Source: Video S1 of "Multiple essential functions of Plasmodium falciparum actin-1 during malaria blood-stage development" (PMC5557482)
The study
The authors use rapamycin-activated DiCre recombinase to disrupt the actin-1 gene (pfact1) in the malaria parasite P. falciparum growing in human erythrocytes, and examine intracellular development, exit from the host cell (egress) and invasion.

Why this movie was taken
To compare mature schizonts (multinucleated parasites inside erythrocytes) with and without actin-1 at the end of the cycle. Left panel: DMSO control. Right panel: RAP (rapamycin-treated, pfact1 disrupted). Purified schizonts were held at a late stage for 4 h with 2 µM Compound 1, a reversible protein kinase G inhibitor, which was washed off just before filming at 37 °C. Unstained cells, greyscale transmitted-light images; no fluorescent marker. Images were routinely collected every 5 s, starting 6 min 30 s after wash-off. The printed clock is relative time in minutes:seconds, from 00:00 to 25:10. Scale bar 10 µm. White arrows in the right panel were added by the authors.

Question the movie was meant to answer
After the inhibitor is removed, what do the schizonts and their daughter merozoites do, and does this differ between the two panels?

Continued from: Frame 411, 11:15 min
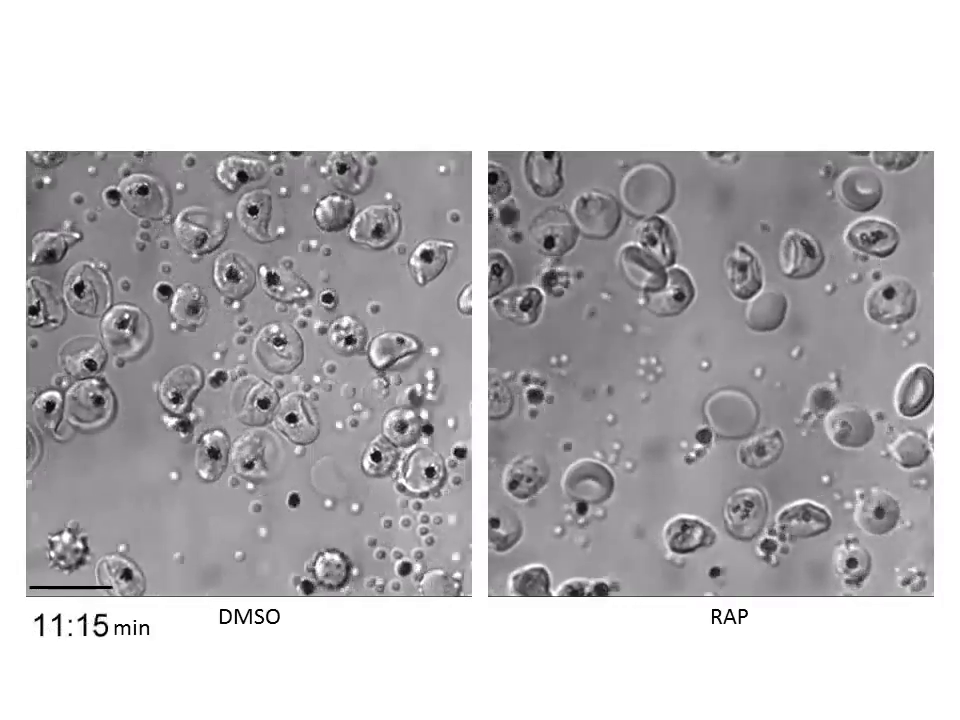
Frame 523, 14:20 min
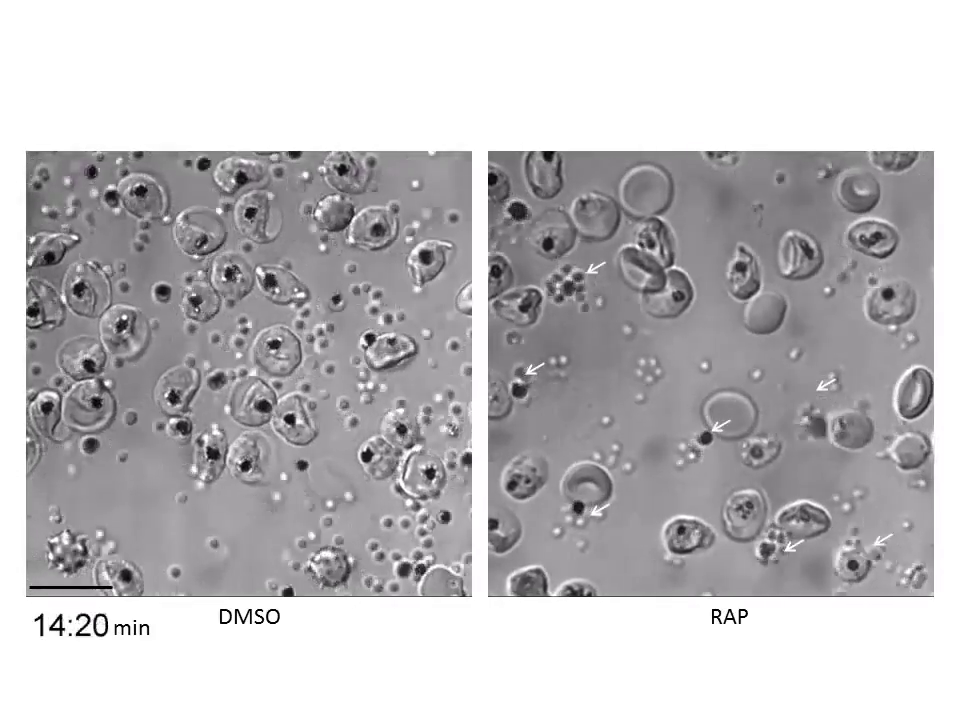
Both populations complete another egress here, but the RAP broods remain more closely grouped. The speckled control schizont is intact at 12:00 and open by 12:15. By 12:50 its merozoites have spread widely, and by 13:20 a pigment body, probably from this brood, rests against the neighbouring infected cell without a rosette. That cell then crumples; merozoite contact could be responsible, but entry is not visible.

In RAP, a round schizont near the lower right ruptures between 12:30 and 12:45; some daughters scatter and others lie beside an infected neighbour. The arrowed upper-left brood, the one beside the folded cell, holds together throughout, and better focus at 14:20 resolves individual round merozoites packed around their residual body about eight minutes after rupture. These daughters are therefore formed but not dispersed, consistent with incomplete final separation, although links are not resolved and stickiness remains possible. A second arrowed brood, wedged between two infected cells, still holds daughters at its pigment almost 14 min after opening. The arrowed left-edge brood now keeps only a few daughters, so retention is leaky.

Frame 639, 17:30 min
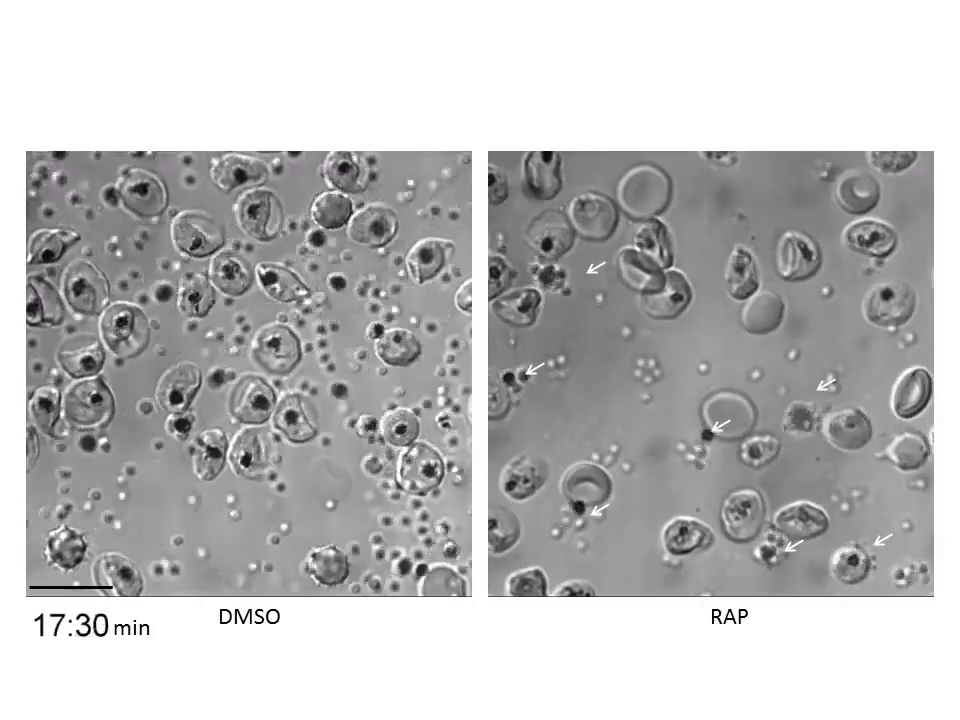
Another control schizont completes egress while the retained RAP broods barely change. The control parasite, one of a touching trio of infected cells, has a rounder, lumpier outline by 15:55, with merozoites showing around its pigment. It opens by 16:16, and by 17:00 a pigment body with only a few merozoites beside it rests against the remaining neighbour, as expected when most daughters separate from the residual body.

In RAP I see no clear new rupture. The upper-left brood, beside the folded cell and now about 11 min old, drifts about 3 µm to lie against infected cells, but its merozoites travel with their pigment as a unit. The brood wedged between two infected cells also keeps daughters touching its residual body. Moving together favours physical links, probably from incomplete division, although stickiness remains possible. The pigment-free rosette also keeps its form.

The control cell that crumpled earlier has rounded up, with its pigment still inside. This could be recovery from merozoite contact or swelling before egress; entry is not visible.

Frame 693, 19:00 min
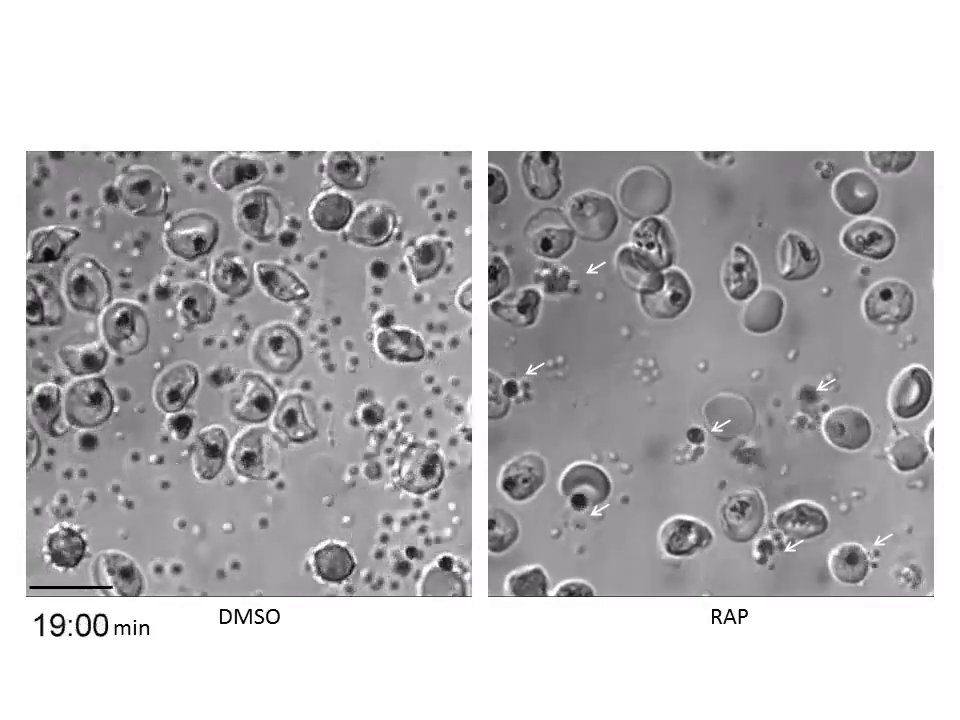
Egress occurs almost simultaneously in both populations, giving a direct comparison of how the daughters separate. In the control, the small round schizont touching a larger infected cell is intact at 18:23 and open by about 18:30. Its merozoites first crowd against that neighbour, then become looser by 19:00, although several remain close. Early bunching is therefore not unique to RAP, and contact with a nearby cell may delay dispersal even when division is complete.

In RAP, the lumpy schizont below the large uninfected erythrocyte opens at about 18:12-18:19. At 19:00 its brood is still a compact clump around pigment, though it has shed a few daughters, is out of focus and is less than a minute old. The upper-left brood beside the folded cell is stronger evidence of retention, keeping daughters at its residual body about 13 min after rupture, probably through unfinished separation.

The control cell that had crumpled and then rounded up, with a pigment body still against it, folds and narrows again by 19:00, so its deformation is repeated and reversible. Merozoite contact could be responsible, but entry is not visible.

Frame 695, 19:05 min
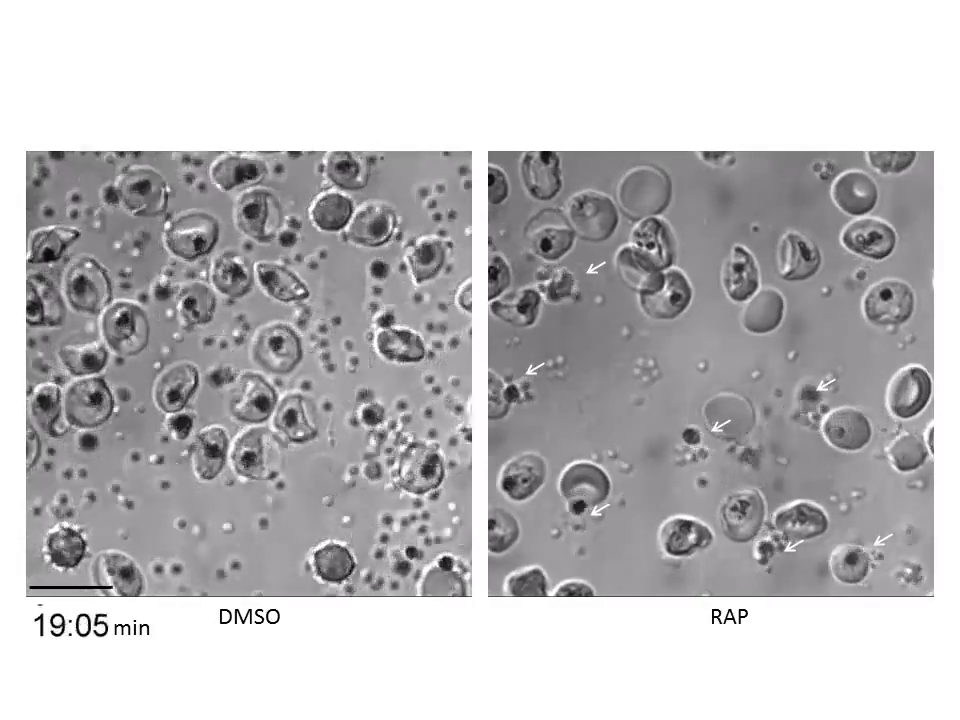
Neither population completes another egress in these 5 s, so the interval shows only how released RAP daughters move around their residual bodies. The upper-left brood turns and shifts slightly beside its infected neighbour, and its merozoites go with the pigment. This again favours physical linkage, probably from unfinished division, though sticky surfaces would behave the same way. The brood that opened less than a minute ago below the large uninfected erythrocyte also stays together; a few daughters now show at its edge, but it is still too blurred and too young to call retained.

By contrast, the pigment body against the other, indented uninfected erythrocyte moves by about 0.8 µm while the merozoites just below it hardly follow. Any link there must be slack, or those daughters are already free and merely nearby. The pigment-free rosette does not move, as expected if it rests on the glass.

The control is essentially unchanged, with merozoites still mostly dispersed and no visible entry.

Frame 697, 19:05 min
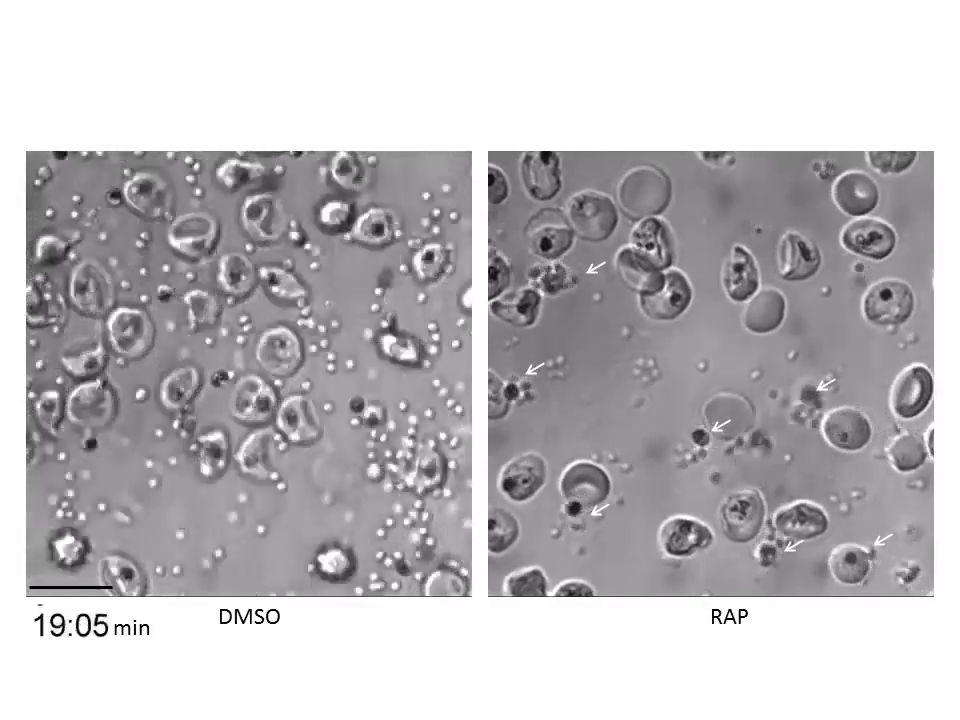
RAP daughters remain gathered around their residual bodies, and neither population shows a clear new rupture. The clock still reads 19:05 although the cells have moved, so I cannot give a rate. The upper-left brood now resolves into individual round merozoites still packed around pigment beside the infected cell, confirming formed daughters that have not dispersed. The brood that opened below the large uninfected erythrocyte has shifted by a micrometre or two, mostly as a group. Its cohesion is consistent with unfinished separation, though sticky surfaces or shared flow could carry it in the same way.

In the control, a focus shift turns merozoites bright and fades pigment inside several infected cells, so neither change means release or pigment loss. It does show the daughters as separate bodies. Many still crowd beside the large infected cell at the right, where proximity need not mean tethering, while several pigment bodies lie nearly bare. Merozoite entry is not visible.

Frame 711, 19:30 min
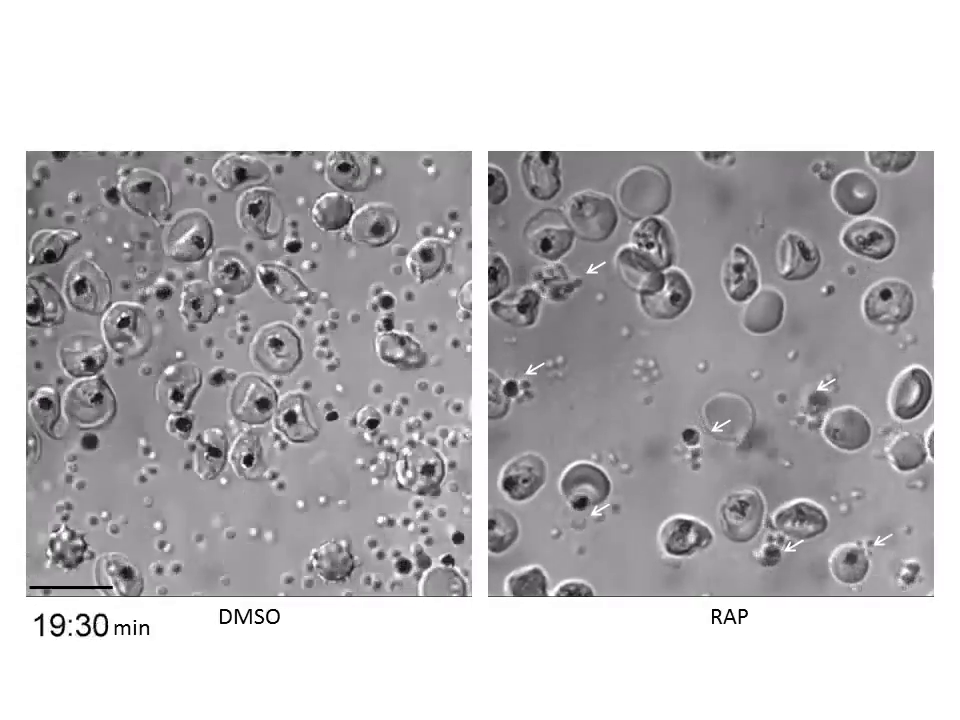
Neither population shows a clear new rupture, and the useful contrast is how the residual bodies behave after egress. In the control, a bare residual body left by an earlier egress wanders 3-4 µm in 20 s until it touches an infected cell, then eases away by 19:30, while nearby merozoites do not follow. It is passive waste moved by flow or diffusion, as expected once daughters have fully separated. Refocusing at 19:30 shows pigment again inside the control cells that had faded, so they had not lysed.

In RAP, the residual body beside the large uninfected erythrocyte shifts by about a micrometre, with a few merozoites still close beneath it. Daughters also stay around the pigment by the folded cell, more than 13 min after rupture, again probably through unfinished separation, though stickiness remains possible. The youngest brood blurs at the erythrocyte's edge, so its fate cannot be judged. The pigment-free rosette holds its form. Merozoite entry is not visible in either panel.

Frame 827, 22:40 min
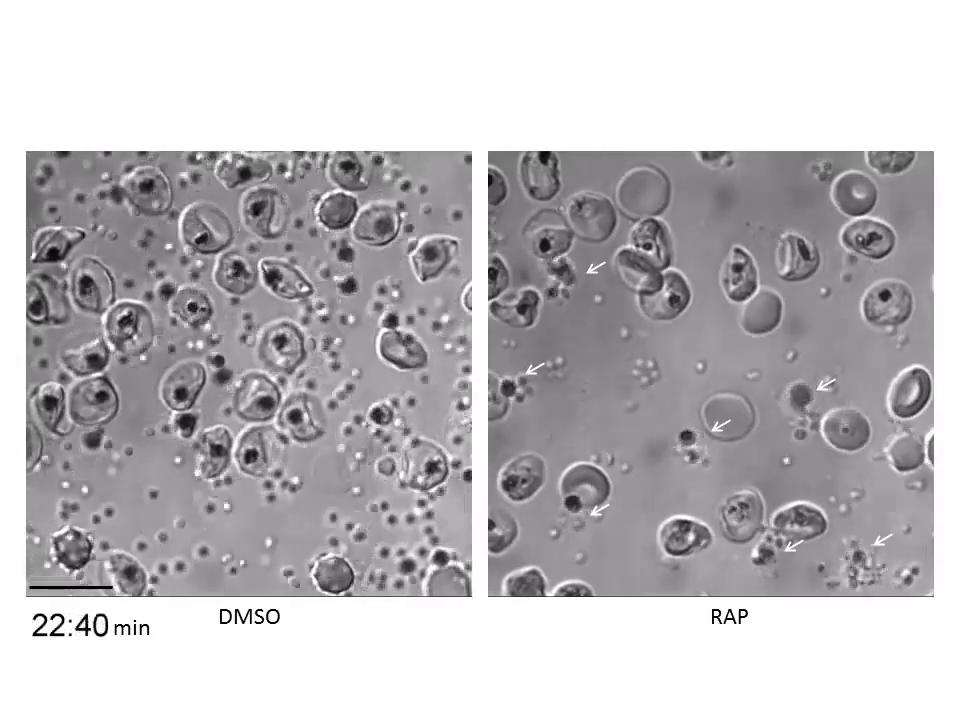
An infected RAP cell opens while the control shows no clear rupture, and its daughters again fail to move away. The round schizont at the lower right is intact at 19:35 and open by 19:40. Its merozoites then form a loose ring around the pigment, still within roughly the footprint of the lost host cell at 22:40, three minutes later. So actin-1 loss permits membrane rupture but probably leaves daughters linked to the residual body, although poor membrane recoil or settling on the glass could also keep this looser brood in place. The younger brood below the large uninfected erythrocyte leaves view by 19:45, so whether it dispersed is unknown.

The upper-left brood beside the folded cell turns against its neighbours with its merozoites still clustered, about 16 min after opening.

In the control, nearly bare residual bodies drift between cells, as before. The two crenated erythrocytes now differ: the lower-left one keeps its spikes, while the other is almost smooth. Recovery after merozoite contact or from osmotic stress would both fit the smooth one, and entry is not visible.

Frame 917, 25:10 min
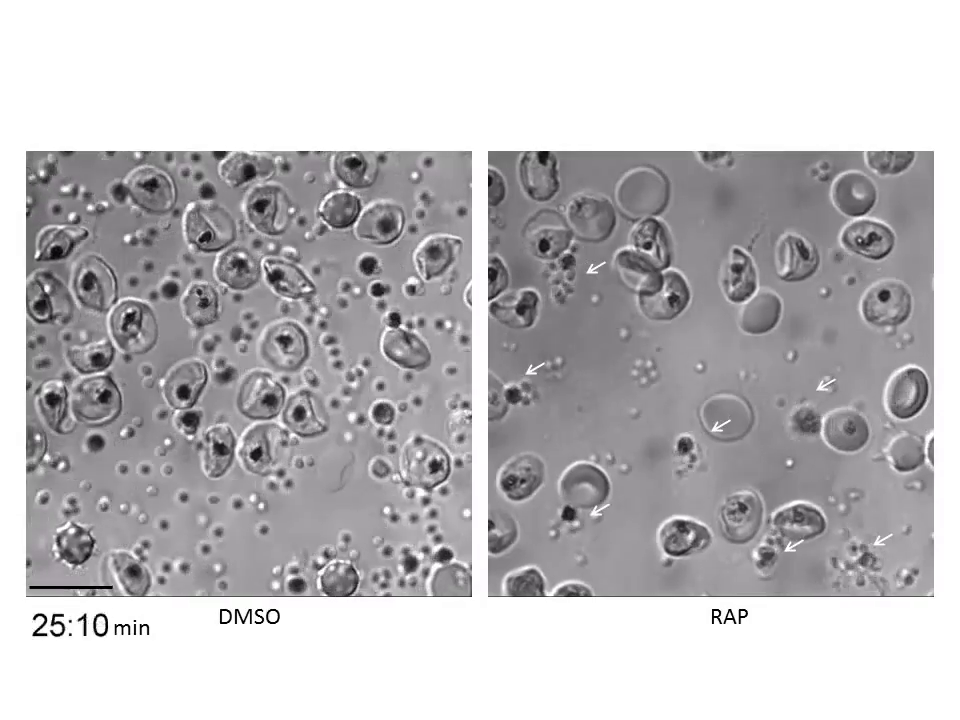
Both populations end the movie without another clear rupture, about 31.5 min after wash-off. Infected cells still intact in each panel were probably too immature to use the reopened kinase gate, since the block holds only parasites that have reached it.

In RAP, retention persists. The upper-left brood beside the folded cell pulls out into a short chain yet remains together about 19 min after opening, suggesting slack links or sticky contacts. The brood wedged between two infected cells keeps daughters after more than 24 min, and the lower-right brood is still grouped after about 5.5 min. All six residual bodies in clear focus touch at least one daughter. The pigment-free rosette is unchanged. Overall, actin-1 loss permits rupture but often leaves formed daughters bunched, probably through incomplete final division, although some broods did disperse.

In the control, about a dozen residual bodies, most nearly bare, lie among scattered merozoites, and several keep wandering. The lower-left erythrocyte remains plainly spiky while the other crenated cell stays nearly smooth, so crenation is not reversing everywhere. Merozoite entry is not visible in either panel, so this movie cannot test invasion.

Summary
*P. falciparum* schizonts divide into merozoites inside an erythrocyte, leaving a residual body that holds haemozoin. From other work, protein kinase G starts the secretion and proteolysis that break the vacuole and then the host membrane, and Compound 1 holds mature schizonts at that gate (PMC3649973). After wash-off, both populations egress mostly in ones and twos. Two control and about nine RAP schizonts open by 01:10, and others follow in both panels, including a nearly simultaneous pair at 18:12-18:30 and a last RAP rupture at 19:35-19:40. Visible opening often takes 5-10 s. Control daughters mostly spread within seconds to a minute, leaving bare residual bodies, some of which wander freely; one brood, open by 01:50, crowds its pigment for about ten minutes. Some RAP broods also disperse, but many stay bunched. The upper-left brood beside the folded cell opens at 06:10-06:15 and still holds daughters at 25:10; another, wedged between two infected cells, opens by 00:40 and does the same. Actin-1 probably helps daughters finish separating from the residual body and each other. Many infected cells in both panels never open, probably because they were too immature.

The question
The movie answers this partly. Schizonts rupture in both panels, so treatment to disrupt actin-1 does not prevent egress; what differs is dispersal. At 25:10 about a dozen control residual bodies are mostly bare among scattered merozoites, whereas all six RAP residual bodies in clear focus touch daughters, and the upper-left brood has moved with its pigment as a unit. The difference is not absolute: several RAP broods scatter, and two control broods bunch, one of them for about ten minutes. Some RAP broods left focus before their fate was clear. One field per treatment supports no comparison of egress rates. Tethers are not resolved, so incomplete division remains an inference, with stickiness or weak membrane recoil as alternatives. It agrees with other work, in which *P. falciparum* needs actin dynamics to complete division but not to egress, and joined merozoites follow loss of actin-1 (PMC6688858). No merozoite entry is visible in either panel, so invasion is untested.

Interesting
1. Broods vary in both panels: some RAP broods scatter within about 20 s and others stay bunched for over 20 minutes, while one control brood stays clumped for about ten. Residual actin-1, incomplete gene excision, differing maturity or a persisting membrane could explain this; one early RAP rosette held rigid until 04:25, then broke up within about 5 s, as if a membrane gave way. I am sure of the variation, not its cause. Staining actin-1, merozoite plasma membrane and host membrane in individually followed broods, with electron microscopy, would test it.

2. A RAP rosette without visible pigment keeps its geometry from about 06:15 to 25:10. Daughters might stay joined to each other after losing the residual body, or simply be stuck to the glass. I am sure it persists but unsure why; its fixed position while other bodies drift favours the glass. Gentle flow, non-adhesive coverslips and a membrane dye would separate these.

3. Some control infected erythrocytes crumple and round up repeatedly, and one crenated cell becomes smooth while another stays spiky. In RAP, an uninfected erythrocyte with a brood against it from 01:00 to 25:10 keeps a smooth outline. Merozoites may need actin-1 to deform a cell they touch, but different host cells, osmotic stress or incipient egress also fit. My confidence is low. Calcium imaging with labelled merozoites and uninfected target cells in both populations, with and without an invasion blocker such as heparin, would help.

